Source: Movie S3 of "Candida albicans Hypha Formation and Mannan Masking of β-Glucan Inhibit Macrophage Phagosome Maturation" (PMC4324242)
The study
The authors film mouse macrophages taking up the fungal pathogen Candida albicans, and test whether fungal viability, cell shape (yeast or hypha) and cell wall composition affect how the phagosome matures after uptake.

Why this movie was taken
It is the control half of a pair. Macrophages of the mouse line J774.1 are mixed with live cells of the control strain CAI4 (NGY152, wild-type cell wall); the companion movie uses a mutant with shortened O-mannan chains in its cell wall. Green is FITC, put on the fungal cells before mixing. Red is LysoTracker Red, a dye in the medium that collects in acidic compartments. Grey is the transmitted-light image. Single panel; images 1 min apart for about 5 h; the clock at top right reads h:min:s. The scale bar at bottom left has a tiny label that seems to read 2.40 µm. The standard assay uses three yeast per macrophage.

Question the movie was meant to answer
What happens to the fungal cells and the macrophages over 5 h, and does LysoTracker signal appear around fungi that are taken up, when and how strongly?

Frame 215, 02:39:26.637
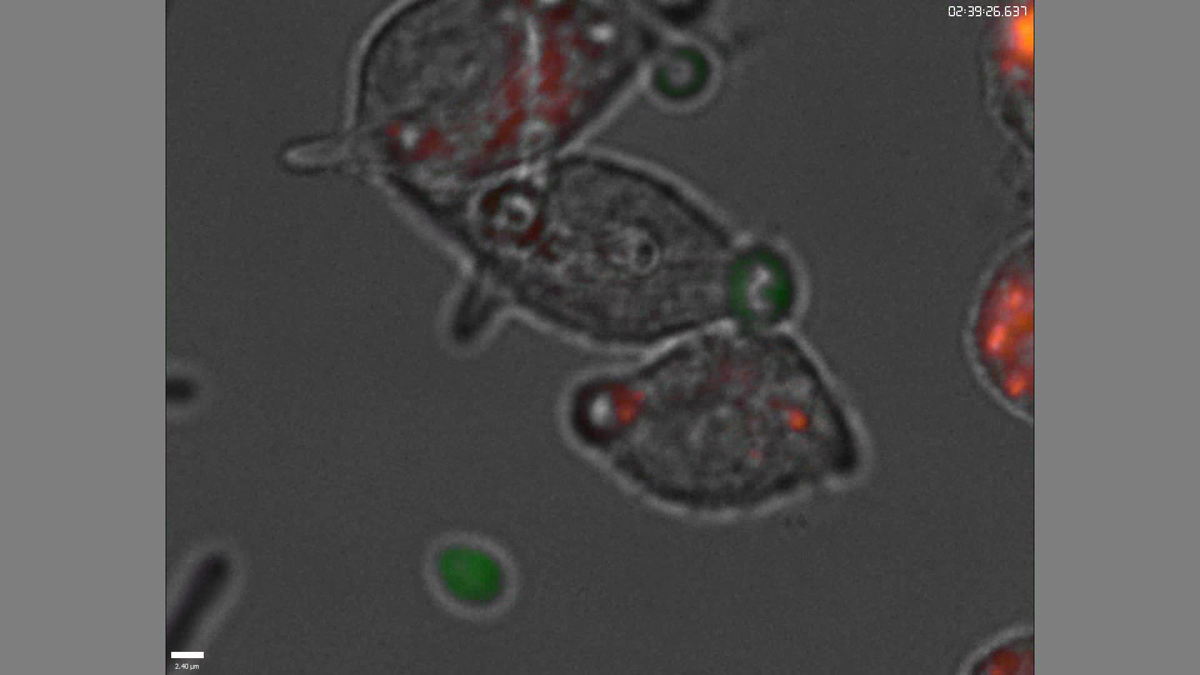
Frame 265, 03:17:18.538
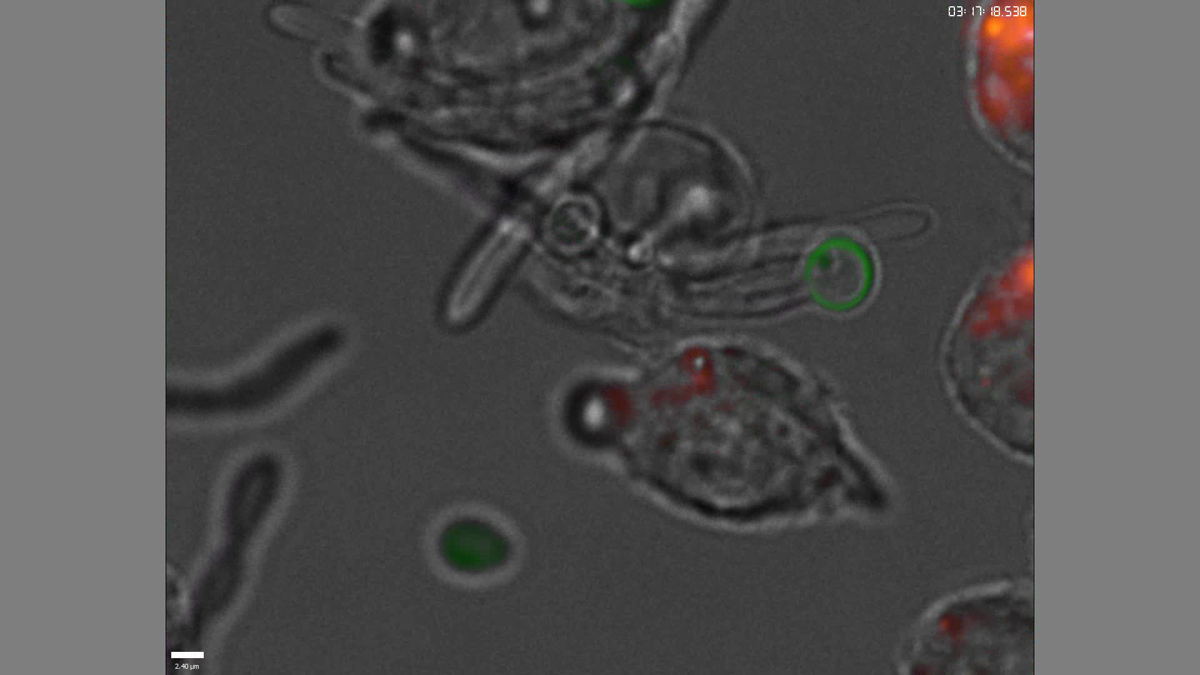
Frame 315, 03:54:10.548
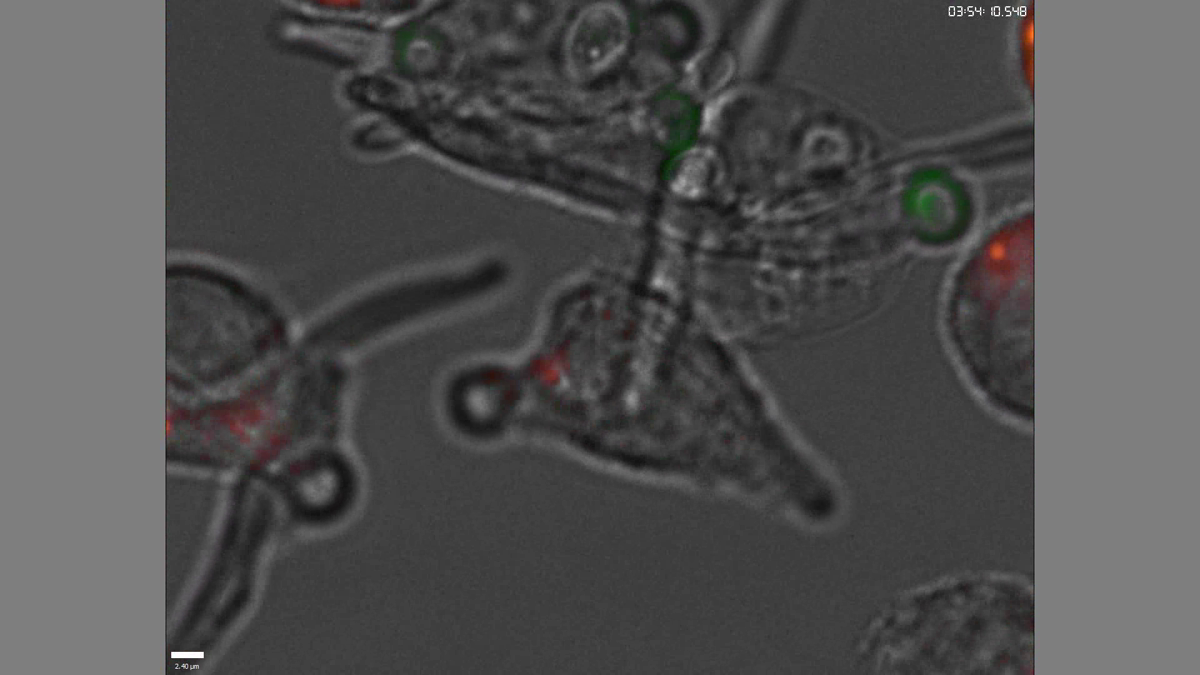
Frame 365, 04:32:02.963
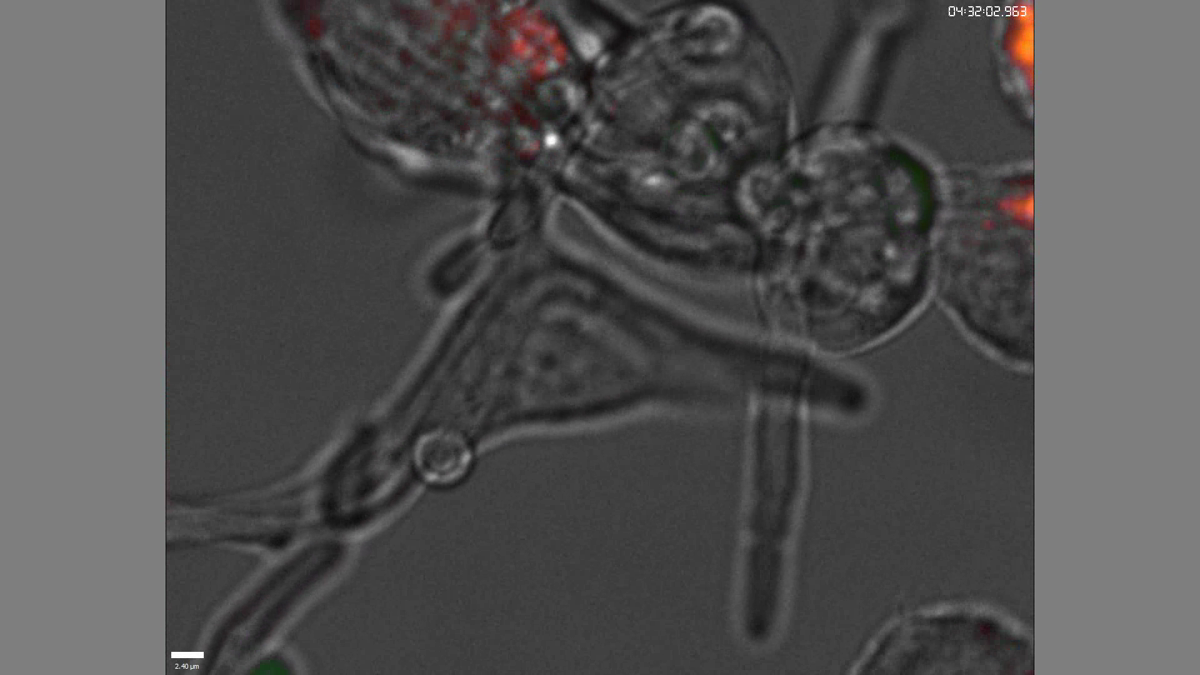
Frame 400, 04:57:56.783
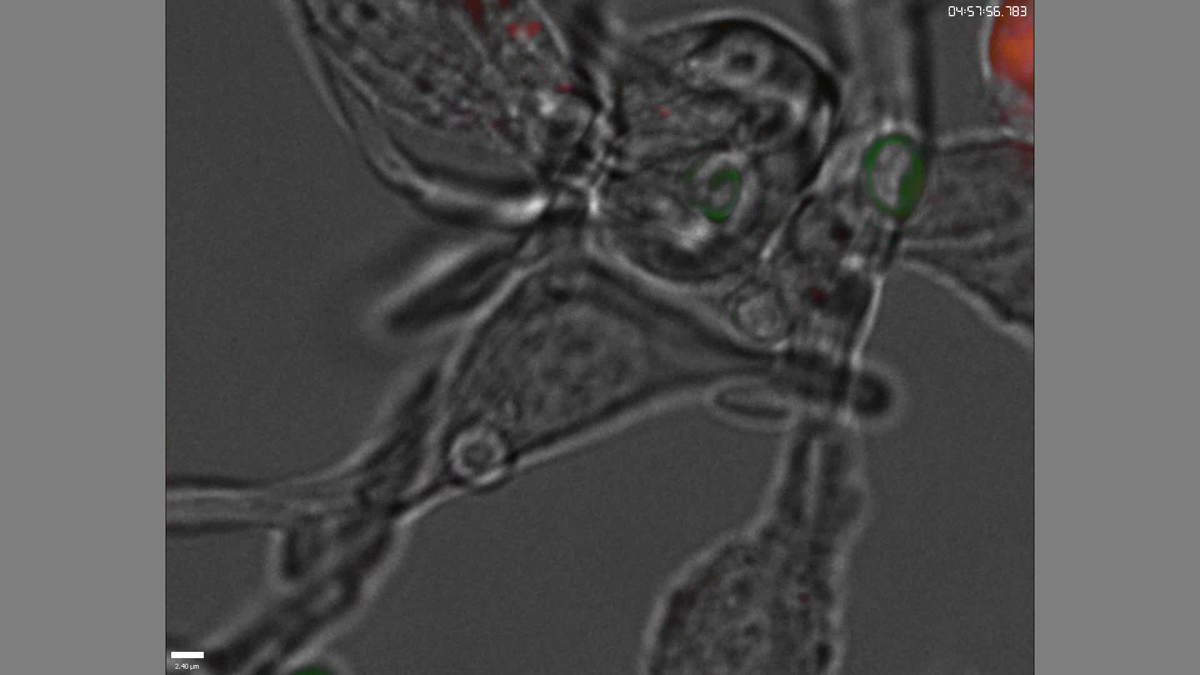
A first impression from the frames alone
The host cell lengthens at about the hyphal growth rate, then stops near the time it loses LysoTracker. By eye from the sheets, using the 2.4 µm bar, the distance from bulge to opposite tip rises almost steadily from about 17 µm (2:23) to about 23 µm (3:17), 28 µm (3:41) and 32-33 µm (4:24). That is about 0.13 µm/min, matching the notes' rate for a free hypha. It then stays near 31-33 µm to the end. Late close-ups show the tapered process as a parallel-sided tube with a blunt dark tip, as if membrane were sleeved over a hypha. Inference: the macrophage shape records the length of a hypha inside it, and extension stops around the time the host loses acidity (about 4:13). Host death would be expected to free the hypha, so the stop is unexplained.

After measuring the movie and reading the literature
Trapped hypha stretches macrophage, then its reach plateaus
In one macrophage, a fungal filament growing inside it is seen to go with the cell lengthening from about 19 to 32 micrometres in stop-and-go steps, after which the straight-line length stays flat for the last 40 minutes, but the filament is bent and filmed in one focal plane, so the movie cannot show that growth really stopped.

What cannot be tested comes first: the movie has one focal plane and no fungal wall, membrane or death stain. It can show how far the hypha reaches in the image, not whether it stopped growing or why. Everything below rests on one cell.

The lower macrophage swallows a yeast that already carries a germ tube. Frames 129-141 show the uptake, and the dark tube stays as a hooked process. The yeast later bulges at the opposite pole, with a LysoTracker seam running towards the process. That the late process holds this same hypha is a strong inference.

The lengthening is real but less regular than described. Yeast-to-tip distance was 19-20 µm from 2:22 to 2:45, rose to 28 µm by 3:48, paused until 4:02, and jumped to 32 µm by 4:18. It then stayed between 30.7 and 32.5 µm; an unblinded second read agreed. The mean rate, 0.109 µm/min, is well below the 0.188 µm/min at which the same fungus grew before uptake, so host length is not a simple ruler of hyphal growth.

The claimed match with loss of acidity is loose. Most red had gone by about 4:00, with a last trace at 4:17, although red had also dipped and recovered earlier. The last lengthening step falls between these times, while the cell flattened and met a hypha from the left, so pulling may contribute. Host death is not shown: outline and nucleus remain visible, and the texture test failed to separate live from burst cells.

Why the plateau? The straight line is a poor measure here. From frame 326 arcs round the nucleus lead into the process, and a plausible bowed path is 41-42 µm when the chord is 31-32 µm. The authors say of this cell that its hypha, at 4:00, 'starts to bend within the host cell'. Yet the bowed path is also flat after 4:24, which counts against bending as the whole answer, and the test for tilt was inconclusive. Growth in depth or a true slowdown remains. One neighbouring hypha lengthened by about 8 µm in the last half hour, so growth in the field had not ceased.

Known work covers the ingredients: internalised and folded hyphae grow more slowly, some apices cease elongating inside macrophages, and hyphal expansion destroys phagosome acidity. I did not find this single-cell trace in print. It is a modest, unreplicated new case of a known kind, with the stop unproven.

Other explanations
1. Real slowing or arrest of the hypha (about 40%). For: chord and drawn path both flat, while 1 neighbouring hypha went from 6.8 to 14.6 µm between 4:30 and 4:58 (0.29 µm/min, 5 hand readings, part of which may be sliding out). Against: single focal plane, no stain.
2. Host death causes the stop (about 10-15%, a subset of rival 1). For: red gone; inner texture steadier (correlation two frames apart 0.31-0.70 before frame 330, 0.75-0.86 from frame 338). Against: last lengthening step follows most of the red loss; outline and nucleus stay visible, unlike the burst upper cell; the texture test does not separate states, as the burst cell scores 0.48-0.94 and live cells 0.28-0.77 and this cell had stopped moving.
3. Crawling, spreading or tethering sets the length (contributes to the 4:02-4:18 step, about 50%; sole cause under 10%). For: contact with another hypha at the left from about frame 321 and flattening to a triangle; stepwise rise. Against: steady tube and uptake seen.
4. Duplicate frames or reading error make the plateau (under 5%): clock times used; repeat read agrees.

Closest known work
Nearest: PMC8053999 (passages opened): macrophages, J774.1 included, fold hyphae; internalised hyphae grow slower and folded ones slower still. Same: bending and reduced extension inside. Differs: measured over about 1 h, with no host-length record or link to LysoTracker loss in the passages read.
PMC11482207 (passages opened): many hyphal apices inside macrophages cease elongating and swell. Same: arrest inside the host. Differs: swelling not evident here.
PMC6134096 (passages opened): hyphal expansion stretches and ruptures the phagosome, with loss of acidity. Same: growth precedes acid loss. Differs: phagosome level, no growth stop.
PMC10581180 (passages opened): damaged phagosomes go with longer hyphae and less folding, opposite to arrest on acid loss.
PMC4363425 (passages opened): Rab14 retention correlates with hyphal length; no host-shape measure in passages read. PMC5897098 and PMC6199499 seen only as abstracts.
Left as new: one cell's length trace with a late plateau, unreplicated.

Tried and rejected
Tip darkness as a depth gauge: 21-25 in the plateau but already 23.7 at frame 311; inconclusive. Texture correlation as a death test: burst cell 0.48-0.94, live cells 0.28-0.77; does not separate them. Straight extrapolation of the pre-uptake rate: about 48 µm at 4:58, above chord (31) and drawn path (42), so either growth slowed inside well before the plateau or part of it is hidden. S4 tube as matched control: cell mostly out of frame. S1: too coarse. No automatic tracking: neighbours touch the outline. Needed but not possible here: z-stack, membrane and chitin stain, death dye, more cells.

